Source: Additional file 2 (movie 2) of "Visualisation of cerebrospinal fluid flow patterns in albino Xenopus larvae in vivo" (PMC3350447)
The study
The authors inject small polystyrene beads into the brain ventricles of living, anaesthetised albino Xenopus laevis larvae, whose skin and brain are nearly transparent, and film the beads to follow the cerebrospinal fluid (CSF).

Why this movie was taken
It is part of the basic description of CSF movement, ventricle by ventricle. It shows the third ventricle of one untreated stage 48 larva, seen from the dorsal side in a single transmitted-light view. BSA-coated beads were injected into the fourth ventricle, which connects to the third through the cerebral aqueduct. The dark blue dots are beads, probably the 5.8 µm blue ones, although the caption does not give the type; they serve as passive tracers of the fluid. The third ventricle contains a choroid plexus, but nothing is labelled in the frames. No clock or scale bar is visible, and the frame interval and orientation are not stated for this movie.

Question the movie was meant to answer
How do beads move within the third ventricle, along what paths and in which directions, and how does their speed compare from place to place?

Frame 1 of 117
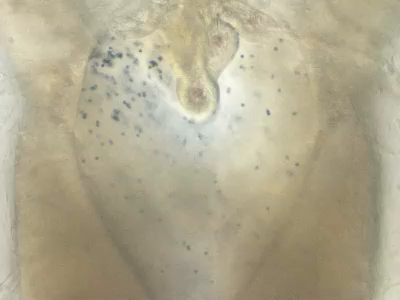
The third ventricle is a fluid-filled chamber in the larval brain, walled by neuroepithelium that stays clear enough here to expose its whole outline, from a broad end to a tapering one. The lobed, thick-rimmed tissue projecting into the broad end is probably the choroid plexus; its reddish cores would fit blood inside folds of secretory epithelium. In vertebrates generally, the plexus secretes CSF by moving ions and water from blood into the ventricle, while beating ependymal cilia, the heartbeat and body movement stir or push it. Cilia would be expected to give steady, wall-hugging currents, and the heartbeat a back-and-forth motion. The beads make no force of their own, so their paths should show which regime dominates where, though only as projected from above.

The CSF already carries beads throughout the chamber, so tracer injected into the fourth ventricle has passed through the aqueduct, driven by flow, injection pressure or both. The fluid is not evenly mixed: beads crowd, partly in clumps, between the plexus and one side wall, and are sparser on the other side and in the taper, which probably leads toward the aqueduct. That crowding could mark a recirculating eddy, slow fluid, beads stuck to tissue or simply uneven delivery; one still cannot separate these.

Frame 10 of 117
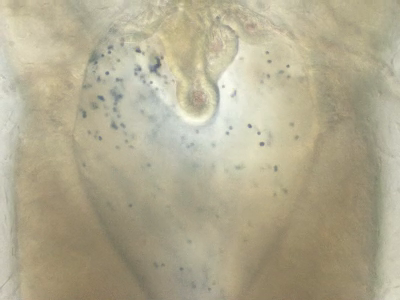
The CSF is circulating in persistent, regional currents, which fits cilia-driven flow better than heartbeat sloshing: followed beads hold their direction, with no clear reversal. In Xenopus tropicalis tadpoles, paralysing the cilia stops this circulation, whereas losing the heartbeat does not (PMC7731788). In the middle of the taper, fluid runs toward the plexus. Near the plexus tip, beads swing out into the sparser side, then travel back toward the taper. This return stream is among the fastest, carrying beads roughly twice as far as those in mid-taper.

On the crowded side, speed changes around what looks like a loop. Beads in its outer part drift toward the wall and base at less than half the return stream's pace. At the base of the plexus they gather into a dense group, which speeds up as it reaches the flank and then outruns the return stream. This favours a recirculating eddy as the main cause of the crowding. A few beads by the wall barely move, so they are probably stuck or in near-still fluid. Opposing streams would probably mix CSF without requiring much net transport, though depth is hidden and no cilia are resolved.

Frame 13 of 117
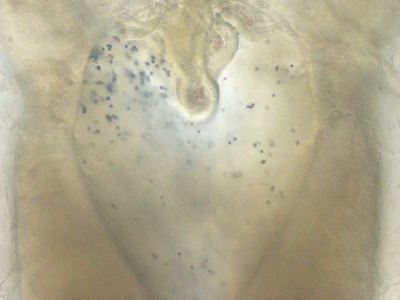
Clumped beads beside the plexus are being pulled apart by moving CSF, so they were not simply fixed to its epithelium. The dense group at the plexus flank splits: a few beads carry on down the flank toward the tip, but most turn away from the epithelium, blur a little and spread back into the crowded side, while beads nearer the base follow onto the same flank. The crowded loop therefore seems to have a short inner limb that turns back before the tip. Carriage along a surface with shear fits a ciliary current. The forebrain plexus of Xenopus laevis is densely covered with multiciliated cells by about stage 45 (PMC3848805), but the driving cilia are not resolved here. Beads hugging the crowded wall hardly move.

At the tip, the current sweeps beads around the epithelium onto the sparser side. A small cluster there moves outward and then bends toward the taper, staying together, so its beads probably adhere. The return stream is fastest well inside the wall and curves back toward the midline farther down, as a closed loop would; near-wall beads lag. Beads low in the taper still move toward the plexus, covering about two-thirds of the return stream's distance, so the rising stream is faster here than in mid-taper. Directions persist, again arguing against pulsation as the main driver.

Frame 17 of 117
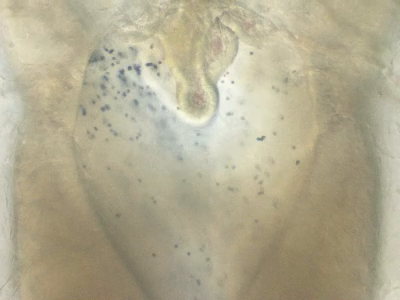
The CSF keeps circulating in the same loops, and the beads now suggest that fluid rising through the middle of the taper returns along both sides. On the sparser side, the adherent cluster advances toward the taper in near-even steps, matched by neighbouring single beads; those close to the wall cover about half as far. On the crowded side, a few beads drift sideways from the midline, and one beside the taper wall creeps away from the plexus, so a weaker mirror return probably exists there.

Central taper beads cover about half the distance of the fast return stream. The whole brain lurches slightly toward the taper at frame 17, which makes their rise look shorter, but the currents carry on unchanged, so body movement is not what drives them.

At the plexus, beads that turned off the flank move back across the eddy toward the crowded corner, while others leave that corner for the flank. Several beads appear along the far flank; those that can be followed move outward and toward the taper, so the return stream is also fed from beside this part of the plexus. This steady resupply without reversal supports ciliary propulsion, though the cilia remain unresolved and depth could hide crossing streams.

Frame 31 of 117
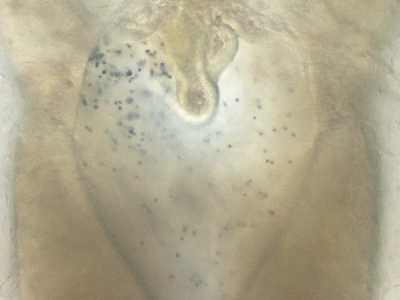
The circulation divides below the plexus tip, and one branch feeds the crowded eddy. A clump that starts as a blurred patch there travels steadily sideways toward the crowded wall, then begins to turn toward the plexus base. It sharpens on the way, so this fluid probably also changes depth. Meanwhile successive groups of beads leave the crowded corner for the plexus flank. Together these two paths complete most of a loop, which explains the crowding better than sticking, although a few wall beads stay put.

On the sparser side, the current still runs toward the taper. The wall-side bead bends inward with the narrowing chamber, at roughly half the speed of the inner stream, and central taper beads again rise slowly toward the plexus. Beads beside the far flank keep moving outward into the return stream. The brain lurches again near frames 28-30 and settles back, without turning any stream. Directions stay steady, which still fits ciliary propulsion, though no cilia are resolved.

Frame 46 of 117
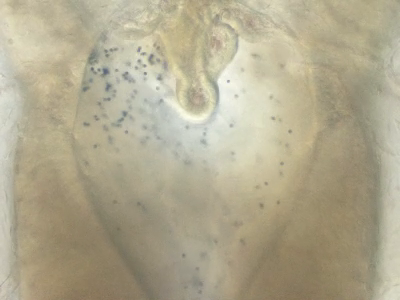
The CSF keeps turning through the same circuits, and the crowded-side eddy now looks nearly closed. Clumps drift outward below the plexus, turn along the wall side toward the base, then cross to the plexus flank and head for the tip. At least two bead groups make that last turn in succession. They seem to arrive in batches because the tracer is patchy, since the stream itself shows no reversal. Another blurred clump sharpens as it enters the outer arm, again suggesting a change of depth. A wall bead and the dark corner patch stay put while neighbours pass, so these are probably stuck to the ependymal surface.

On the sparser side, beads still run toward the taper and bend inward. One nearer the wall covers about seven-tenths of the inner stream's distance, while another, higher up, covers less than half. Drag from the wall therefore slows the fluid by different amounts along its length. Central taper beads still rise toward the plexus. This steadiness fits ciliary driving, still inferred rather than seen.

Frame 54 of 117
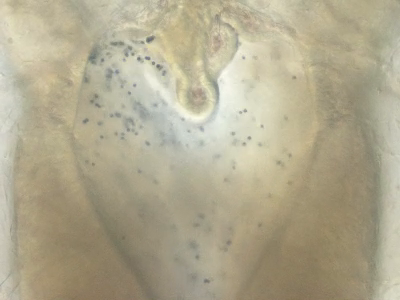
The CSF keeps recirculating without reversal, and the crowded eddy is still being refilled. A clump in its outer arm moves along the wall side into the corner at the plexus base, while others take its place. Near the roof of that corner, beads now string out and collect as a dense clump at the base, where the flank current begins. Another blurred patch drifts outward from beside the mid-flank, so some fluid probably turns back before the tip, at a different depth; the eddy may be a three-dimensional roll rather than a flat loop. The dark corner patch still does not move.

Past the tip, an adherent pair sweeps outward, then toward the taper. New beads enter the taper from its narrow end and rise centrally. At the edge of that stream, a few descending beads appear to slow, bend inward and rise again, suggesting that the larger loop closes within the taper. Steady ciliary driving remains the likeliest, though unseen, cause.

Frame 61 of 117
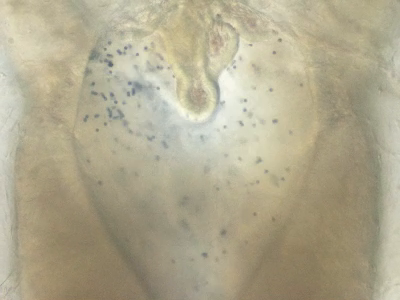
The crowded eddy now looks more like a three-dimensional roll. CSF draws the dense clump away from the plexus base and spreads it along the flank, but many beads blur about halfway to the tip instead of carrying on around it. A diffuse patch then emerges there and drifts outward, toward beads already in the outer arm. Flank fluid therefore probably dives or rises before turning back, though a separate patch at another depth could look similar.

Some tracer still passes the tip. More beads also come into view beside the far lobe of the plexus and move outward into the sparser side. The return stream thus has a second source besides the tip, though whether that fluid has passed above, below or along the plexus is hidden. The adherent pair keeps running toward the taper, about twice as far as a rising central bead. On the crowded side, a bead by the taper wall descends more slowly, strengthening the case for a weaker mirror return. A brief lurch of the brain at frame 57 leaves these directions unchanged. The continued one-way flow still fits unseen ciliary driving.

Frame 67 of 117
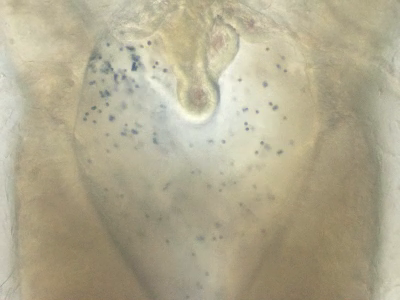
The CSF appears to have a short inner circuit within the crowded-side roll. The diffuse patch beside the mid-flank first edges outward, then sharpens and turns back as a clump toward the plexus base, while single beads head down the flank toward the tip. Tracer leaving the flank current can therefore re-enter it without rounding the tip, probably by changing depth, although different clumps may have merged. This would hold tracer there even while it moves. Below the plexus, another clump drifts toward the crowded wall, covering only about a third of the distance of the fast return stream.

Past the tip, a small cluster leaves the far flank and moves outward, and far-corner beads travel toward the taper, so the plexus side keeps feeding the return stream. Central taper beads keep rising, but one near the stream's edge barely advances as a wall-side bead descends, consistent with slow fluid between opposing currents. The absence of reversal still favours ciliary driving, though cilia remain unseen.

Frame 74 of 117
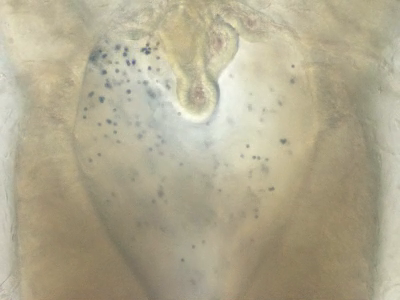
The crowded-side CSF carries flank fluid out of focus and back outward before it reaches the plexus tip. The dense clump can now be followed from the corner to the plexus base and down the flank; about halfway along it stretches, blurs and slows, then edges away from the epithelium as a diffuse patch. It is probably the same tracer that gathered at the base near frame 54, so one lap of the inner circuit takes about 14 frames, and recurring clumps may be returning ones. This makes an unrelated patch at another depth less likely and strengthens the three-dimensional roll, though whether fluid dives or rises remains hidden. Next to the plexus the clump moves about twice as fast as the sparser-side return, the fastest flow in the chamber, and it slows farther away. That fits propulsion near the plexus surface, probably ciliary. Another batch already gathers at the base, while outer-arm beads drift steadily toward the wall.

On the sparser side, an adherent pair keeps running toward the taper and bending inward. Beads rising from the taper's narrow end cover nearly the same distance, so the earlier twofold difference depends on position; narrowing may concentrate that upward stream. Wall-held beads remain still, and no stream reverses.

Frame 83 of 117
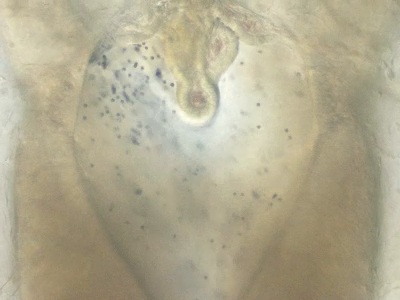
The crowded-side CSF repeats its three-dimensional roll, now with two batches in succession. The dense clump at the plexus base runs down the flank, blurs and edges outward, as its predecessor did; another batch then gathers at the base and already forms a compact clump on the flank. Meanwhile an outer-arm clump travels along the wall side into the corner, passing beads that stay put. Such repeatability points to a stable drive, probably cilia, though none are resolved.

In the taper, fluid slows as the chamber widens: one central bead rises more slowly as it advances, while another entering from the narrow end moves nearly twice as fast. That supports narrowing as a reason for the speed difference. On the sparser side, the adherent cluster still outpaces both, and two beads leave the far flank for this stream. A far-corner bead barely moves, so flow there is uneven.

Below the plexus, a larger clump sharpens while drifting slowly toward the crowded wall; whether it will join the eddy or the weak mirror return is unclear.

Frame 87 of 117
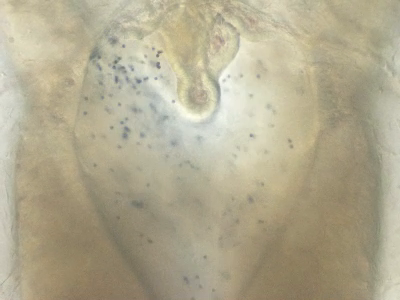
The CSF now confirms the weaker mirror return on the crowded side of the taper. The large clump whose route was unclear had probably risen with the central stream as a blurred patch; it hesitates, then descends away from the plexus, gaining speed. Part of the rising stream therefore seems to turn over into this return. Two other tracers nearer the narrow end descend and bend inward with the narrowing chamber. They cover roughly half the distance of the adherent pair descending on the sparser side, so the two returns are present but unequal.

Between them, a small group enters from the narrow end and rises behind an earlier bead. Higher up, beads below the plexus tip slide toward the crowded side at about the pace of the outer arm, while two nearer the tip barely change place. These could mark the lower limb and the core of a small eddy between the tip current and the crossing stream, though depth may also contribute.

Beside the plexus, the compact flank clump peels outward from the epithelium and strings into an arc across the crowded eddy, while another batch leaves the base behind it. An outer-arm clump drifts toward the wall and base. No stream reverses, in keeping with unseen ciliary driving.

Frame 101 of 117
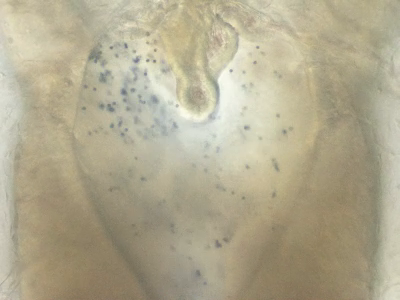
The CSF keeps turning over in both loops, and the rising stream can now be followed well up the taper. A pair of beads entering from the narrow end rises steadily and then seems to slow slightly as the chamber widens. A dark cluster rises along the sparser-side edge of this stream, with another behind it. Opposite them, the adherent pair descends almost as far as the rising pair climbs, so the two streams are now nearly matched. Another descending cluster bends inward and blurs near the rising stream; it could be changing depth to join it, but its turn is not visible.

Beside the plexus, beads gather at the base, spread down the flank, and blur into a broad patch toward the tip while the outer arm drifts back toward the base. The eddy keeps a fairly sharp lower edge, but it is not sealed there: beads crossing below the tip bend up into the outer arm. Its edge therefore marks where the flow divides between the eddy and the mirror return. The large clump in the mirror return can no longer be followed. Steady direction still favours ciliary driving, not seen directly.

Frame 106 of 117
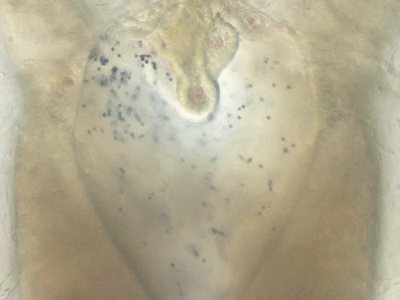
The CSF is resupplying both arms of its circulation. On the crowded side, clumps inside the eddy move toward the plexus base, draw together and sharpen, and the leading ones turn down the flank behind scattered beads. The flank nearer the tip is now almost clear as the blurred patch thins, so tracer again arrives in batches while the current keeps its direction. Wall-held beads stay put.

A faint bead seems to round the plexus tip, and a small group comes into focus beside the far flank and moves outward. Some CSF therefore probably still bypasses the roll. Just beyond, a small cluster runs about one and a half times as far as the adherent pair farther down, so this return slows as it nears the taper.

One bead in the mirror return now descends about as far as that pair, though another lower down is slower, so its half-speed ratio depends on position. Between them, the rising pair covers more than one and a half times the distance of the dark cluster ahead. The widening chamber may slow the fluid, but that cluster also rides the stream's edge, where shear against the descending fluid would hold it back. Steady ciliary driving remains an inference.

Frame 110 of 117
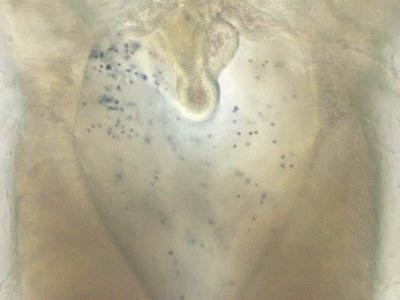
The plexus-side CSF still feeds two routes, and the bypass around the tip can now be followed directly. The faint tracer at the tip proves to be a small cluster: it rounds the epithelium, moves outward on the sparser side and sharpens. Its steps shrink as it leaves the surface, which fits propulsion near the plexus, probably by cilia, though a depth change could also foreshorten its path.

On the crowded flank, the batch leaving the base runs toward the tip, then disperses and blurs. One compact cluster, probably from that batch, instead peels outward while staying fairly sharp, so not all inner-circuit turns need a large depth change. Behind it, corner beads already collect again near the base.

Past the tip, a bead pair travels nearly twice as far as the adherent pair nearer the taper, repeating the slowing seen last time. Central beads keep rising, fastest near the narrow end, and no stream reverses.

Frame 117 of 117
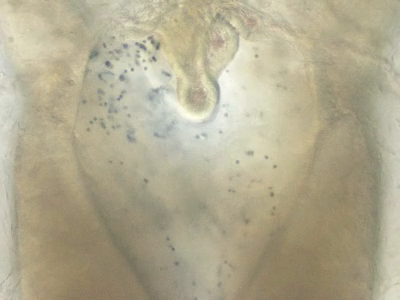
The CSF ends the movie in the same circuits, and the cluster that bypassed the plexus tip now speeds up again. Having slowed as it left the epithelium, it runs toward the taper in lengthening steps, covering about one and a half times the adherent pair's distance as that pair bends inward ahead. It has moved into the return stream, where neighbouring beads arriving from the far flank already run this fast, so joining faster fluid is the simplest explanation. Cilia on the ventricular wall may help to keep that stream moving, but nothing here shows them.

On the crowded side, the inner circuit repeats: a blurred patch beside the mid-flank moves outward, sharpens into a clump and turns toward the base. Behind it, a new batch rounds the base, runs down the flank and blurs in turn, while another gathers.

Tracer just below the tip turns almost in place, while beads farther below slide toward the crowded side. A small, slow eddy therefore lies between the tip current and the crossing stream. Central taper beads rise slowly. Wall-held beads stay put. With no visible reversal in the frames followed, steady ciliary driving fits better than heartbeat sloshing, though the cilia were never seen.

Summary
CSF in this third ventricle circulates in stable regional loops around the projecting tissue that is probably the choroid plexus. Tracer is already spread through the chamber, and crowded between the plexus and one wall, at frame 1. By frames 10-17, fluid rises through the middle of the taper and returns along the sides, most strongly on the sparser side. That return is fed around the plexus tip and from beside the far flank. On the crowded side, beads run fast down the plexus flank, turn away from it, often before the tip (frames 10-14), pass along the wall side and re-enter the corner at the base (frames 31-46). Frames 54-83 show this eddy is probably a three-dimensional roll; one clump seems to lap its inner circuit in about 14 frames. Some fluid escapes around the tip, followed directly at frames 106-117. A weaker mirror return is confirmed at frame 87, and a small eddy turns almost in place below the tip throughout. The circuits persist to frame 117, while a few beads stay put at the wall. Brief lurches of the whole brain (frames 17, 28, 57, 83) do not turn any stream. Steady, one-way, surface-hugging flow fits propulsion by cilia, which were never resolved here; in Xenopus tropicalis tadpoles this circulation needs cilia but not the heart (PMC7731788). Sampling too slow to catch heartbeat motion could hide a small pulsatile component.

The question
The movie answers most of it. Paths and directions are clear: up the central taper (frames 10, 101), down both sides (17, 87), across below the tip into the crowded side (31, 87), around the tip (110), and in an eddy on one side (31-83). Speeds can only be compared relatively, since interval and scale are unstated. The plexus flank is fastest, roughly twice the sparser-side return; that return is about twice the mid-taper stream and the outer arm of the eddy, and wall beads hardly move. Rising fluid slows as the chamber widens (83), and streams slow near walls and where opposing currents meet. The taper is the rear end: the companion movie of the rear opening shows the same chamber, with beads running along both taper walls toward the aqueduct. Depth, net transport and driving force remain unresolved, and this is one larva.

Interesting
1. The circulation is lopsided. A bead-rich roll occupies one side and the stronger return the other. The asymmetric plexus, unequal ciliary drive or uneven bead delivery could contribute. The asymmetry is clear here; its cause is not. Test: map flow in many larvae with evenly mixed tracer, and after plexus removal.

2. The roll recycles tracer beside the plexus (frames 10-23, 54-83, 117). It could hold secreted factors near this epithelium and delay their export. I am fairly confident of recirculation, less of its depth, and retention of molecules is a guess. Test: three-dimensional bead tracking, and residence time of a dye uncaged there.

3. The fastest flow hugs the plexus. Speed falls within a short distance of the flank, as a driven surface would give, and the forebrain plexus of Xenopus laevis carries multiciliated cells by about stage 45 (PMC3848805). The plexus may thus stir CSF as well as secrete it. Confidence is moderate: the speed pattern is measured, the driver is not. The caption of a companion movie reports moving cilia on the left rear ventricular wall, so wall cilia probably contribute too. Test: high-speed imaging of beating on plexus and wall, then flow after impairing cilia or briefly stopping the heart.

